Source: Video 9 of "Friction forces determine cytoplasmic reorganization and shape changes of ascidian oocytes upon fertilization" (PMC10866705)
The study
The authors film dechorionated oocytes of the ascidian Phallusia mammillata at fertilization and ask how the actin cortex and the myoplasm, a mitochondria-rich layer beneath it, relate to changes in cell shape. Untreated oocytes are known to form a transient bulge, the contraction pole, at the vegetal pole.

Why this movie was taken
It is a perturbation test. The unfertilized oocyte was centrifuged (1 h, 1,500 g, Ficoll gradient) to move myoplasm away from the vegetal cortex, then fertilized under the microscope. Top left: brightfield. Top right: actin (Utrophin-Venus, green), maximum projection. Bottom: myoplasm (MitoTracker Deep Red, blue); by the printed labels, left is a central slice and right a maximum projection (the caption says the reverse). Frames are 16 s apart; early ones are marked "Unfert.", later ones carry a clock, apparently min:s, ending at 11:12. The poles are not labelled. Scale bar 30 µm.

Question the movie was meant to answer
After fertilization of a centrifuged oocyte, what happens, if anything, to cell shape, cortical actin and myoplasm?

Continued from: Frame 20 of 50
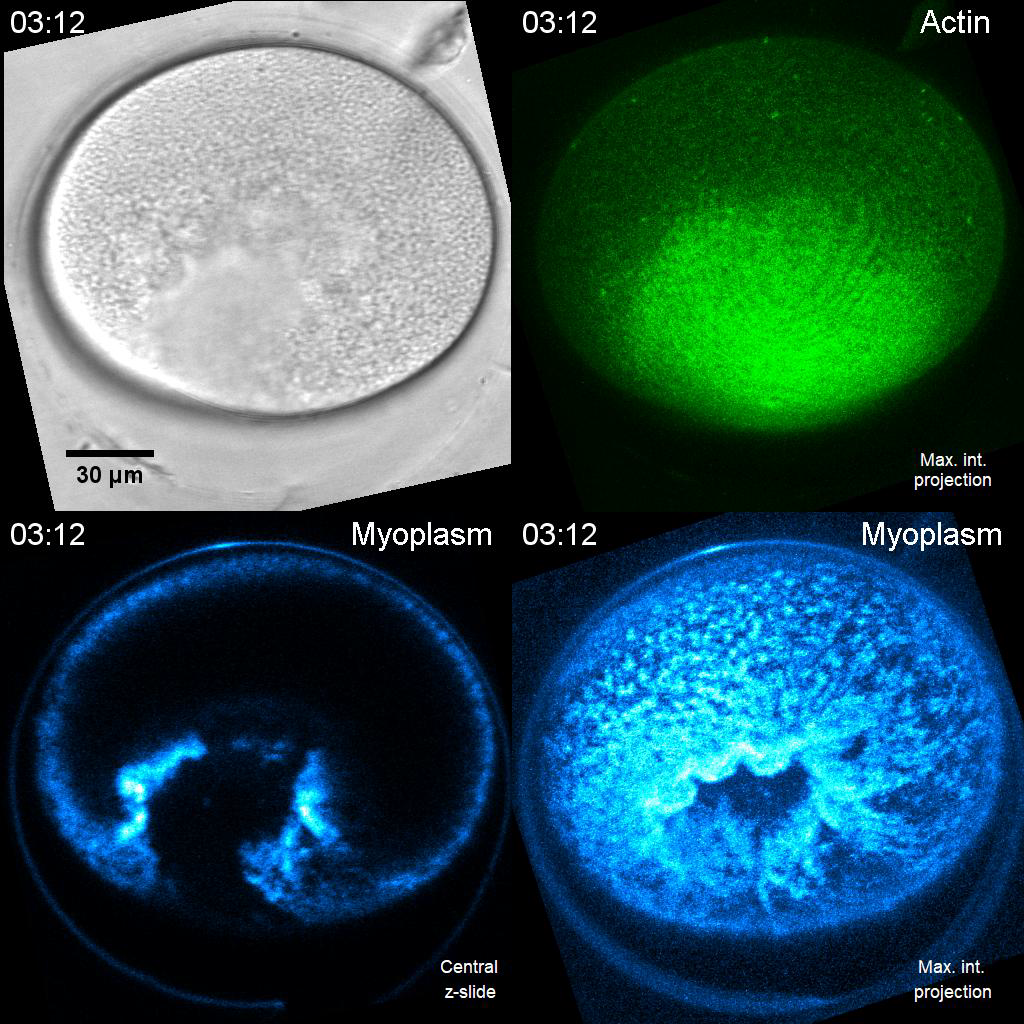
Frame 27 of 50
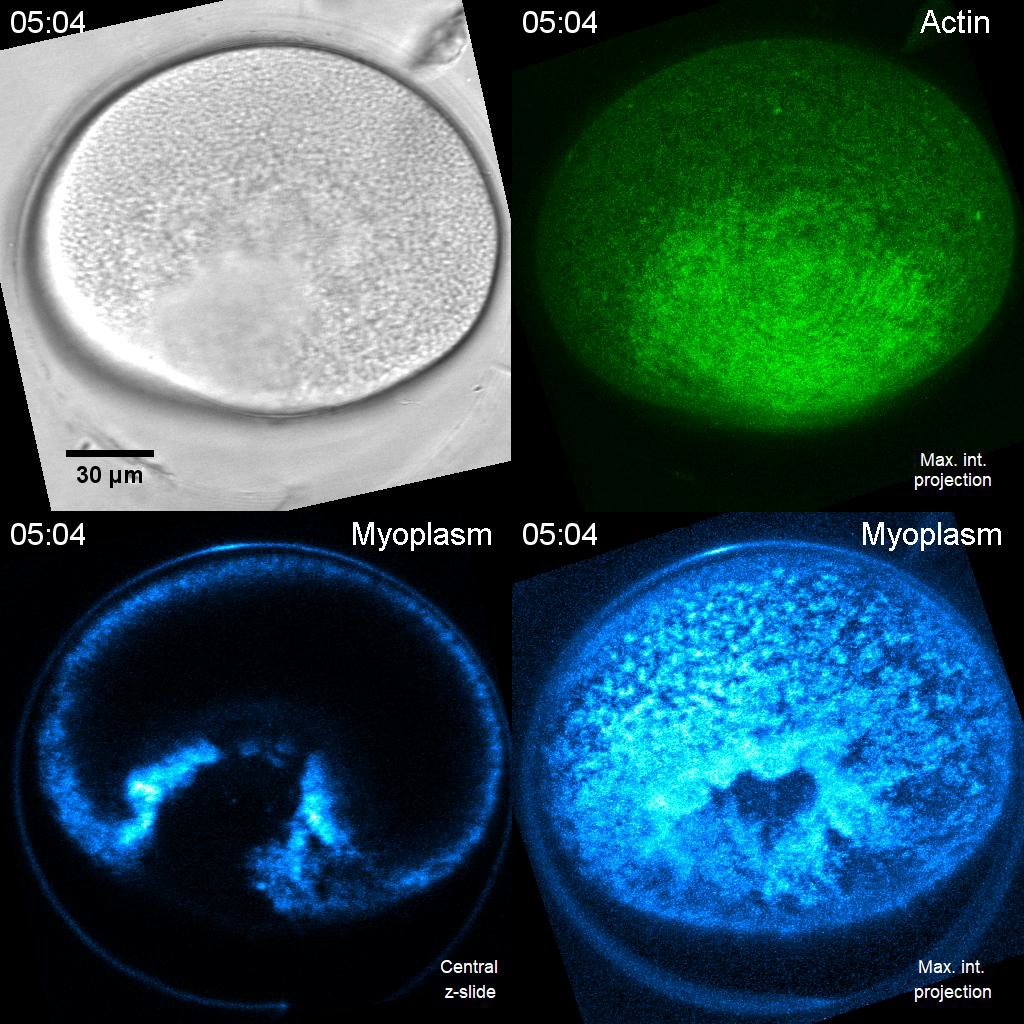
The oocyte is losing its actin cap without recovering its round shape. Utrophin-Venus in the cap dims by nearly a fifth and becomes patchy, and its border grows ragged, yet the cap does not shrink. The depleted cortex meanwhile brightens slightly, which bleaching cannot explain, so the imbalance left by the contraction is probably fading through filament turnover and some actin spreading back. The cell remains flattened and widens by about 3%, with the surface beside the gap still nearly straight. In untreated oocytes of this study the contraction pole is already bulging during this interval while its actin cap also dims, so what is missing here is the bulge, not the loss of actin. Slow viscous recovery or resistance from the deformed myoplasm may hold the flattened shape.

The myoplasm slowly remodels rather than unfolding. On the swollen flank, the lobe near the surface retracts or leaves the slice, and the layer now turns inward as a smoother hook; the opposite mesh stays spread. In projection the gap shrinks and its ridge blurs, suggesting that small buckles merge or relax, though they may also leave the imaged depth. The gap remains open, and there is still no contraction pole.

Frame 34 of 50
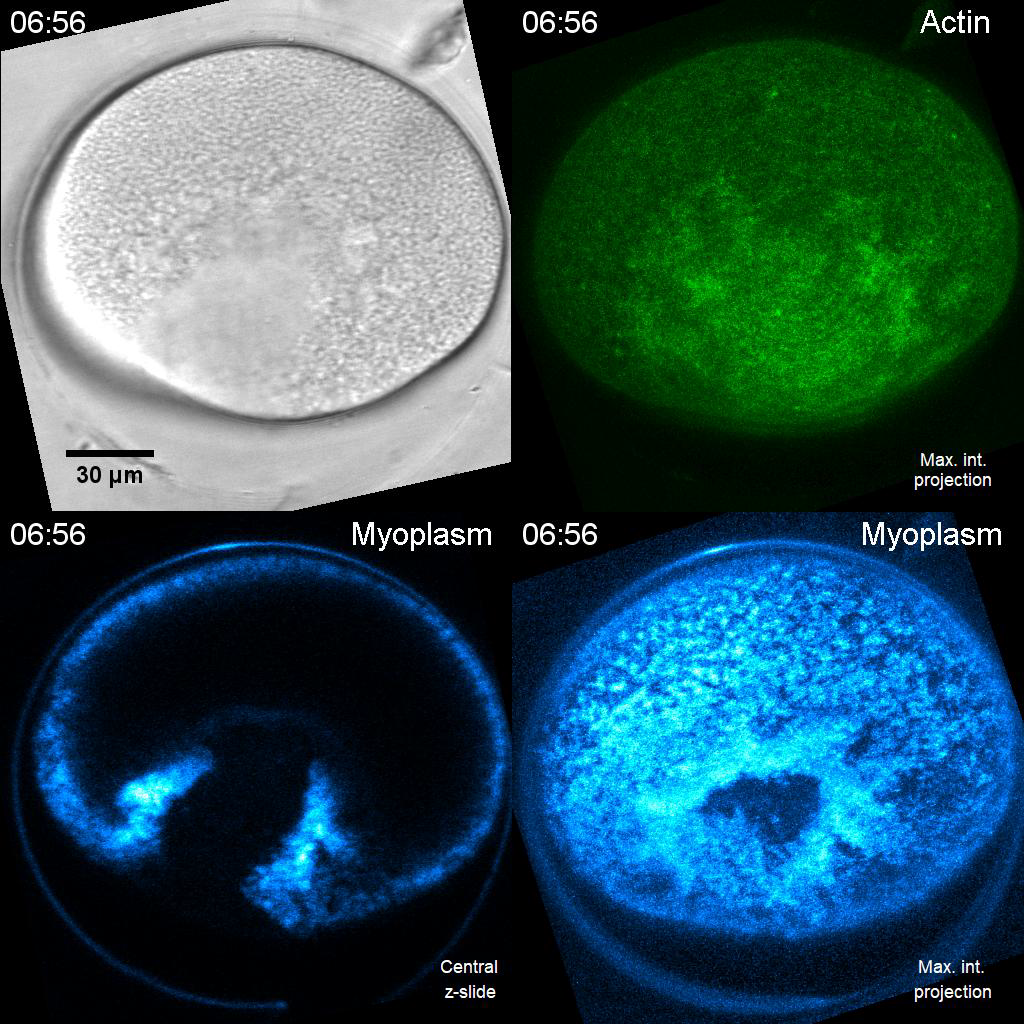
The oocyte is dismantling the actin cap left by its contraction, while its shape starts to change again. Utrophin-Venus in the cap falls by about a quarter and its border breaks up, leaving a ragged, patchy domain that is still nearly twice as bright as the opposite cortex. That cortex does not dim, so this is local filament turnover rather than bleaching.

The cell lengthens by only about 1% along the contraction axis without narrowing. The flank beside the spread mesh of myoplasm straightens, so the gap-side surface now tapers bluntly between two flattened flanks. This could be slow relaxation or the start of a broad protrusion; it is not a distinct contraction pole, which untreated oocytes already show clearly by this time. Because it develops as cap actin declines, a growing actin accumulation is unlikely to drive it.

The myoplasm meanwhile consolidates: the mesh condenses into a denser lobe that shifts outward with the surface near the apex, the opposite hook thickens, and the fragments between the folds leave the slice. In projection the gap widens again, so its earlier narrowing was not lasting closure.

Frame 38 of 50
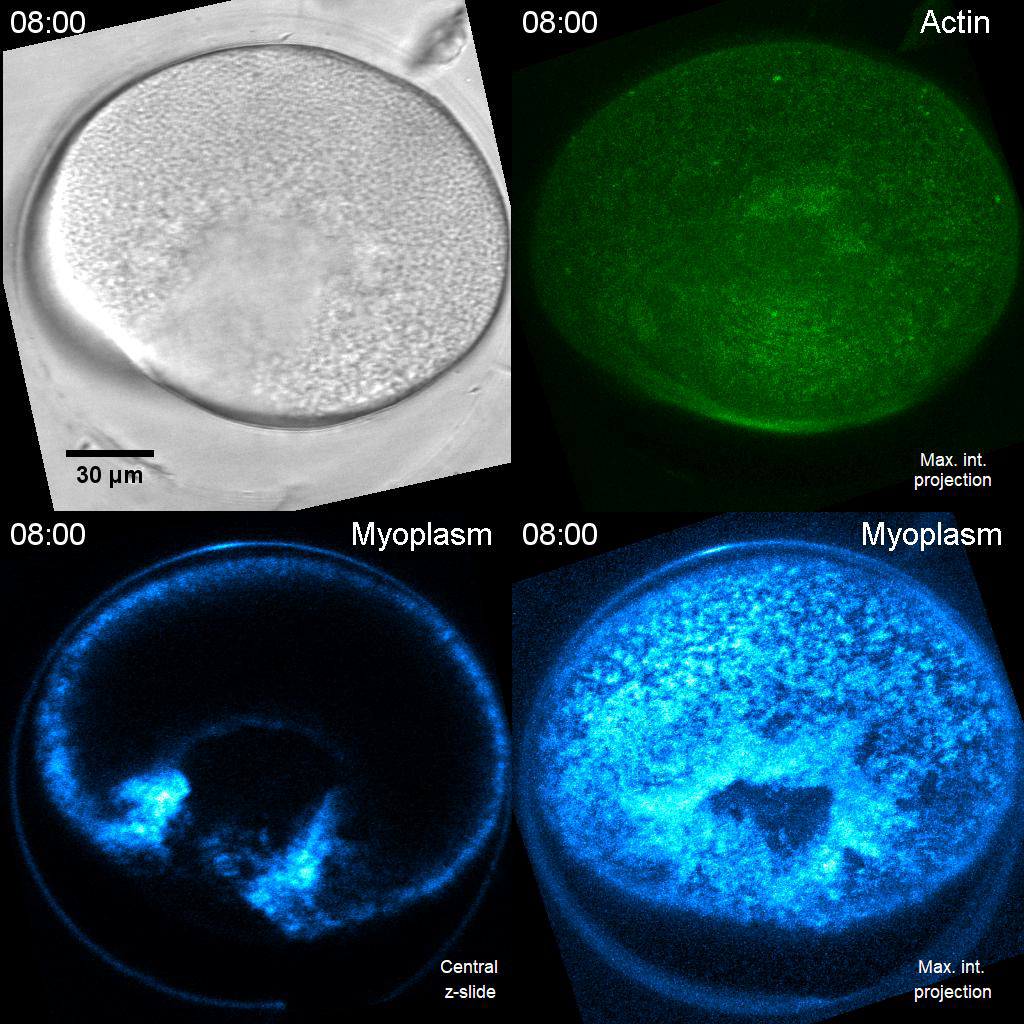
The oocyte has now nearly erased its old actin cap while its gap-side surface changes shape slowly. The ragged cap of Utrophin-Venus fades within about a minute, leaving a weak, fairly even cortex that is only slightly brighter on the gap side. From about 07:44 a thin actin-rich rim appears at the apex, and a separate patch forms over the cell's middle by 08:00. The rim may be new local assembly, or cortex seen edge-on as the surface curves. It appears after the tapering began, so it may reinforce the surface but probably did not start the change.

The cell's overall length grows by 1% at most, with a straight flank running into a broad, blunt apex, still not a distinct contraction pole. In an untreated oocyte the contraction pole reaches full size, about 20 µm high, at this clock time.

The myoplasm's inward folds shorten: one hook rounds into a compact lobe and the opposite spur fades. From 07:28 loose MitoTracker-rich fragments accumulate between the lobes near the surface, almost bridging them. Relaxing folds may be spilling myoplasm back, though out-of-plane movement could contribute; in projection the gap remains open.

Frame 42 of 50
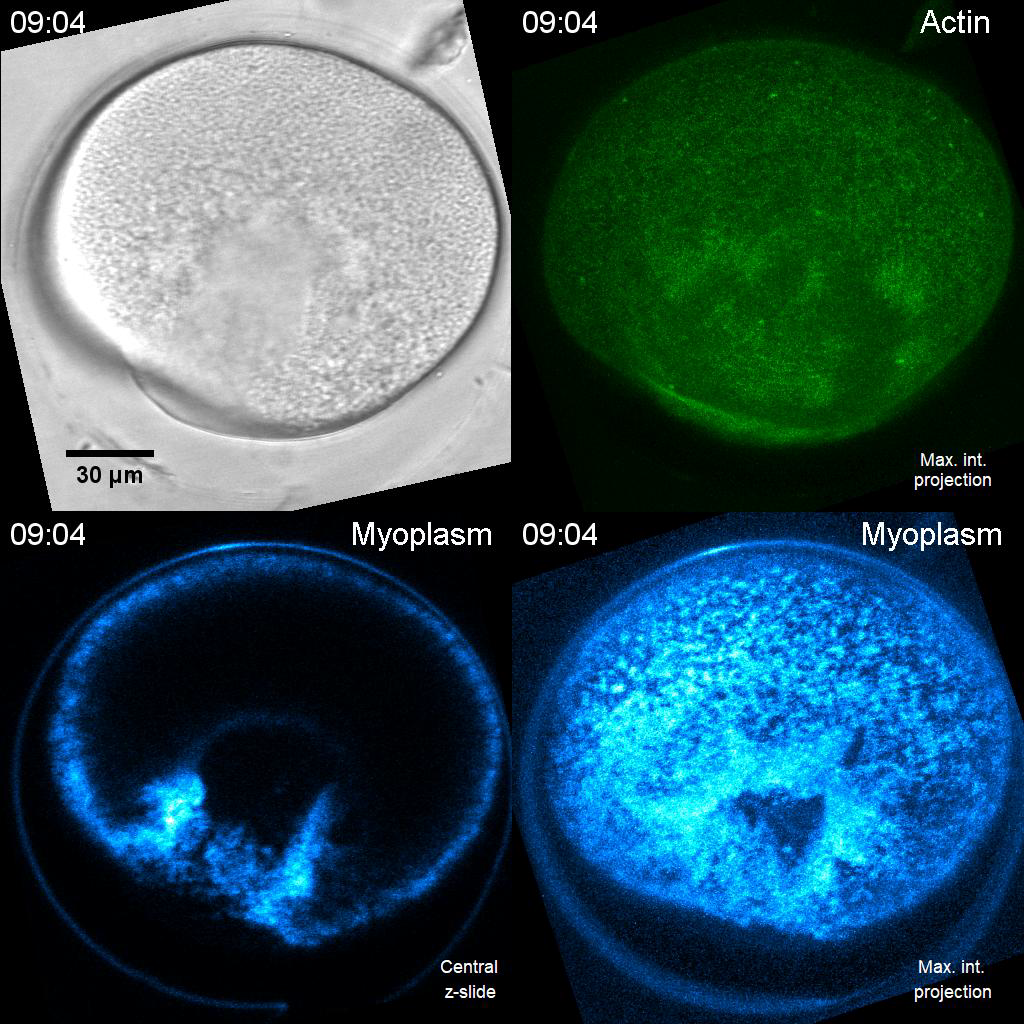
The oocyte relaxes part of its flattening while its cortex re-patterns and its surface beside the apex bulges. It narrows by about 4% and lengthens by about 3% along the contraction axis. From about 08:32 a clear lobe lifts off beside the apex, and by 09:04 it stands about 8 µm out, nearly 60 µm wide. It lies outside the straighter edge of the myoplasm and contains almost none, so it looks like a broad bleb rather than the myoplasm-filled contraction pole, which is more than twice as high in an untreated oocyte.

The actin patch noted at 08:00 proves to be the start of a pulse: by 08:32 Utrophin-Venus forms an arc which, with the bright rim at the apex, almost encircles an actin-poor zone with a brighter centre, then breaks into patches. Such fast change suggests a wave of assembly and disassembly; its trigger is not visible. The cell narrows and the lobe rises as this ring appears, so the ring may be squeezing cytoplasm toward the apex, though tension is not imaged.

In the central slice, myoplasm fragments thin briefly, then nearly bridge the folds, while the gap in projection shrinks to about half. Both are consistent with partial refilling, but the gap stays open.

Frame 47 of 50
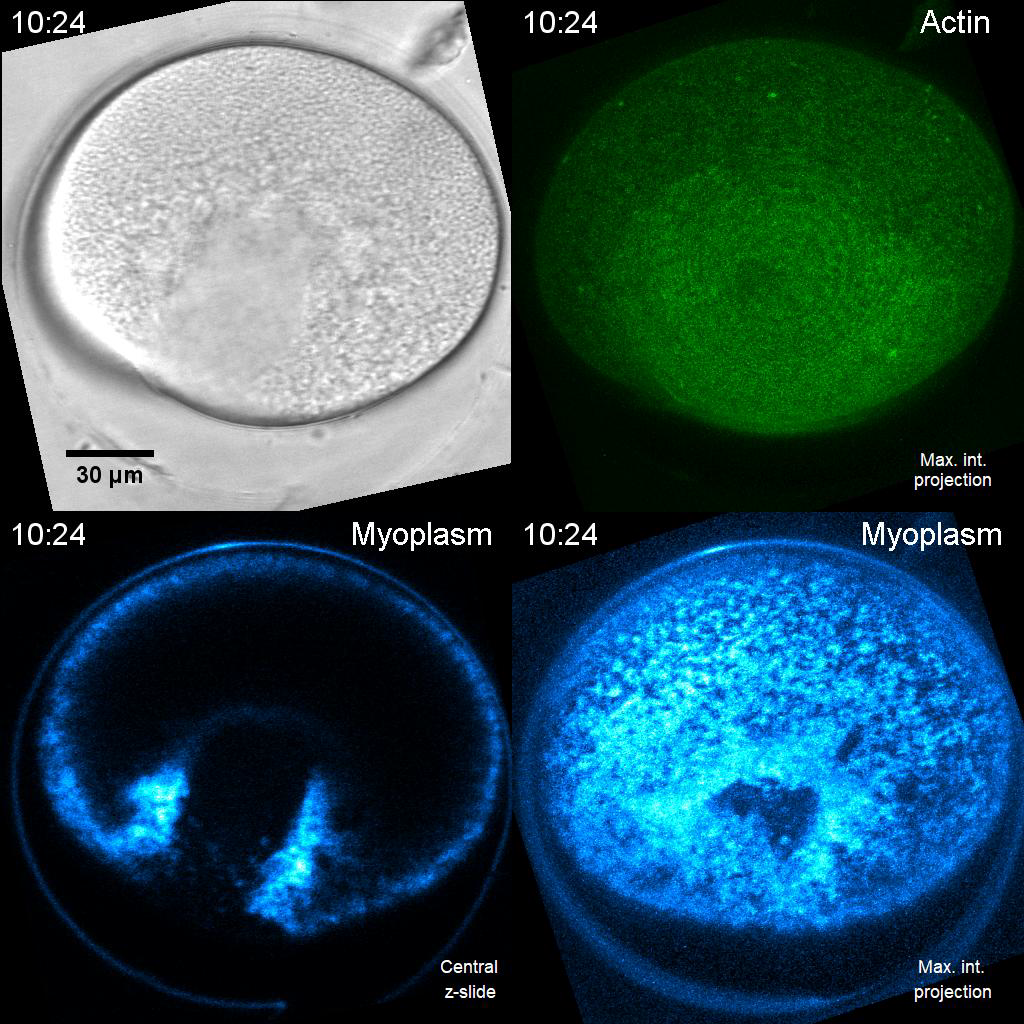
The oocyte's cortex is entering a second actin-rich phase, and the cell flattens again instead of completing a protrusion. The patches of the previous pulse fade by about 09:52. From 10:08, Utrophin-Venus rises broadly over the gap-side half, a domain much more diffuse than the first cap. Meanwhile the cell shortens by 3–4% along the contraction axis and widens by about 2%. Renewed assembly with rising tension would explain both, although myosin and tension are not imaged. An untreated oocyte also gains a diffuse vegetal actin domain at about this time, but it lengthens as its contraction pole is absorbed.

The clear lobe beside the apex peaks at about 9 µm near 09:36, then shrinks and is gone by 10:24. While it stands, actin marks both its base and its outer surface, and the base line fades as the outer one becomes distinct. From other work, blebs form when membrane lifts off the cortex, and a new cortex then replaces the old one (PMC12699424). So the lobe behaves like a bleb, not a contraction pole.

The myoplasm fragments bridging the folds thin after 09:36 and largely vanish from the central slice, while the gap broadens in projection after 10:08. The refilling was therefore not lasting: the fragments were probably drawn toward the rims or out of plane, leaving the region still myoplasm-poor.

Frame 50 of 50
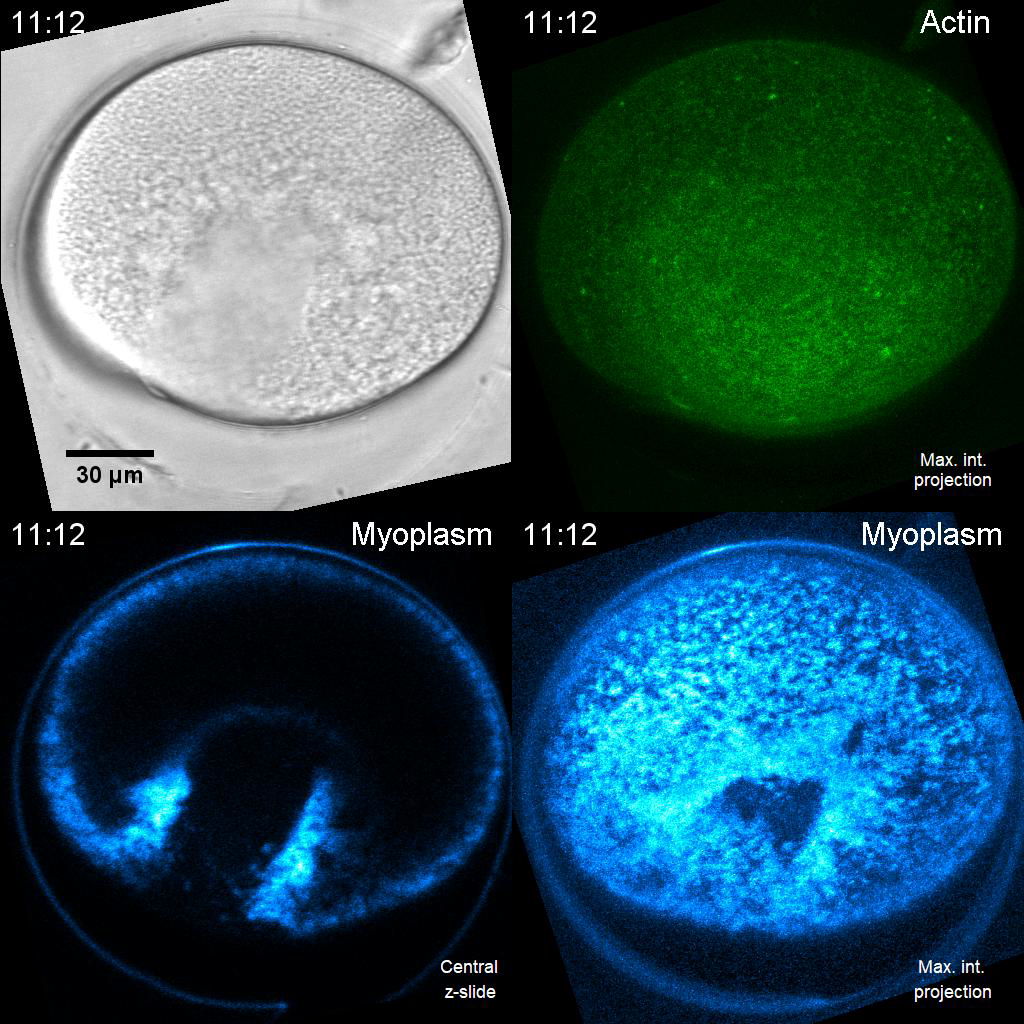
The oocyte ends the movie in a mechanical hold: the cell stays flattened, with length and width changing by no more than about 1%, and no contraction pole forms. The second actin domain stops building but does not simply fade. Its outer parts dim, so by 11:12 the Utrophin-Venus domain is about a fifth smaller and stands out more from the rest of the cortex, although the total signal is slightly lower. It may be drawing together on the gap side, or turning over faster at its edge.

A small nub with a short actin-rich streak becomes clearer where the edge of the lobe had been, so it is probably a leftover fold from the bleb. A polar body is unlikely: in an untreated oocyte it appears opposite the contraction pole and is several times larger.

The myoplasm barely moves. Its two inward folds persist, the last loose fragments thin, and the gap stays open with a smoother rim.

Overall, this cortex contracted, concentrated actin over a myoplasm-poor region and later reassembled, yet produced only a shallow, transient lobe. Untreated oocytes in this study have built their contraction pole and begun absorbing it by this time, so the bulge failed rather than merely ran a little late. This supports a need for correctly placed myoplasm, although one cell without a centrifuged control cannot exclude other effects of centrifugation.

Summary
The oocyte's actomyosin cortex probably drives its shape change, while the myoplasm beneath is carried along and folds. Centrifugation left this layer with a wide gap, but actin covered the whole surface and the cell stayed round until time zero. Actin began rising on the gap side just before then. By 00:32 Utrophin-Venus was depleted opposite the gap, and by 00:48–01:20 it had concentrated into a cap on the gap side, while actin-free holes opened in the depleted cortex. Tension in the cap probably flattened the cell along the contraction axis and pushed out one flank, where a hole lay. The far myoplasm broke into clusters, while the gap's edges buckled and folded inward. The cap stopped shrinking by about 02:40, still about 100 µm wide. It then dissolved, nearly vanishing by 08:00, yet the cell stayed flattened. A blunt taper developed from about 06:56, and a clear lobe beside it rose from about 08:32, reached about 9 µm and was gone by 10:24. Cortical actin pulsed from about 08:00 and rose broadly again from 10:08. At 11:12 the cell remained flattened and the gap open.

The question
After fertilization, the centrifuged oocyte still contracts and polarizes its cortical actin (frames 10–13), flattens and holds that shape (frames 20–27), and folds its myoplasm around a persistent gap. It forms no distinct contraction pole by 11:12, only a blunt taper and a shallow, transient lobe (frames 34–47; end state, frame 50). Untreated oocytes in the same study gather actin into a compact vegetal cap by about 03:00, show a full bulge at about 08:00 and are absorbing it by 11:12. The movie therefore shows clearly what this cell did: an actin cap over a myoplasm-poor region did not produce the normal bulge. It answers only partly why. Correctly placed myoplasm is probably needed, but the poles are unmarked, this is one cell, the cap also failed to compact fully, and there is no centrifuged control with myoplasm restored.

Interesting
First, the flattened shape outlasts the actin cap by minutes (03:12–08:00), and the cap stays wider than in an untreated oocyte (about 100 against 65 µm). Residual tension, slow viscous recovery or resistance from the deformed myoplasm could explain this. I am confident of the mismatch but not its cause. Laser ablation or micropipette aspiration, with myosin imaged, could separate these.

Second, cortical actin re-forms in pulses: a near-ring around an actin-poor zone by 08:32, then patches, then a broad rise from 10:08 as the cell flattens again. An untreated oocyte also shows a diffuse vegetal rise at about 09:20–10:24, so the late phase may be part of the normal programme; I saw no such ring there. This could reflect excitable actin assembly, as known in frog and starfish (PMC9206115), or later calcium signals. Imaging calcium, active RhoA and actin together, in centrifuged and untreated oocytes, would test this.

Third, the clear lobe appears outside the myoplasm edge, carries actin at both its base and outer surface, and retracts within about two minutes. It is probably a bleb where the membrane lifts off a poorly supported cortex, and the later nub its remnant. A membrane label, plus mild myosin inhibition after the first contraction, would test this.

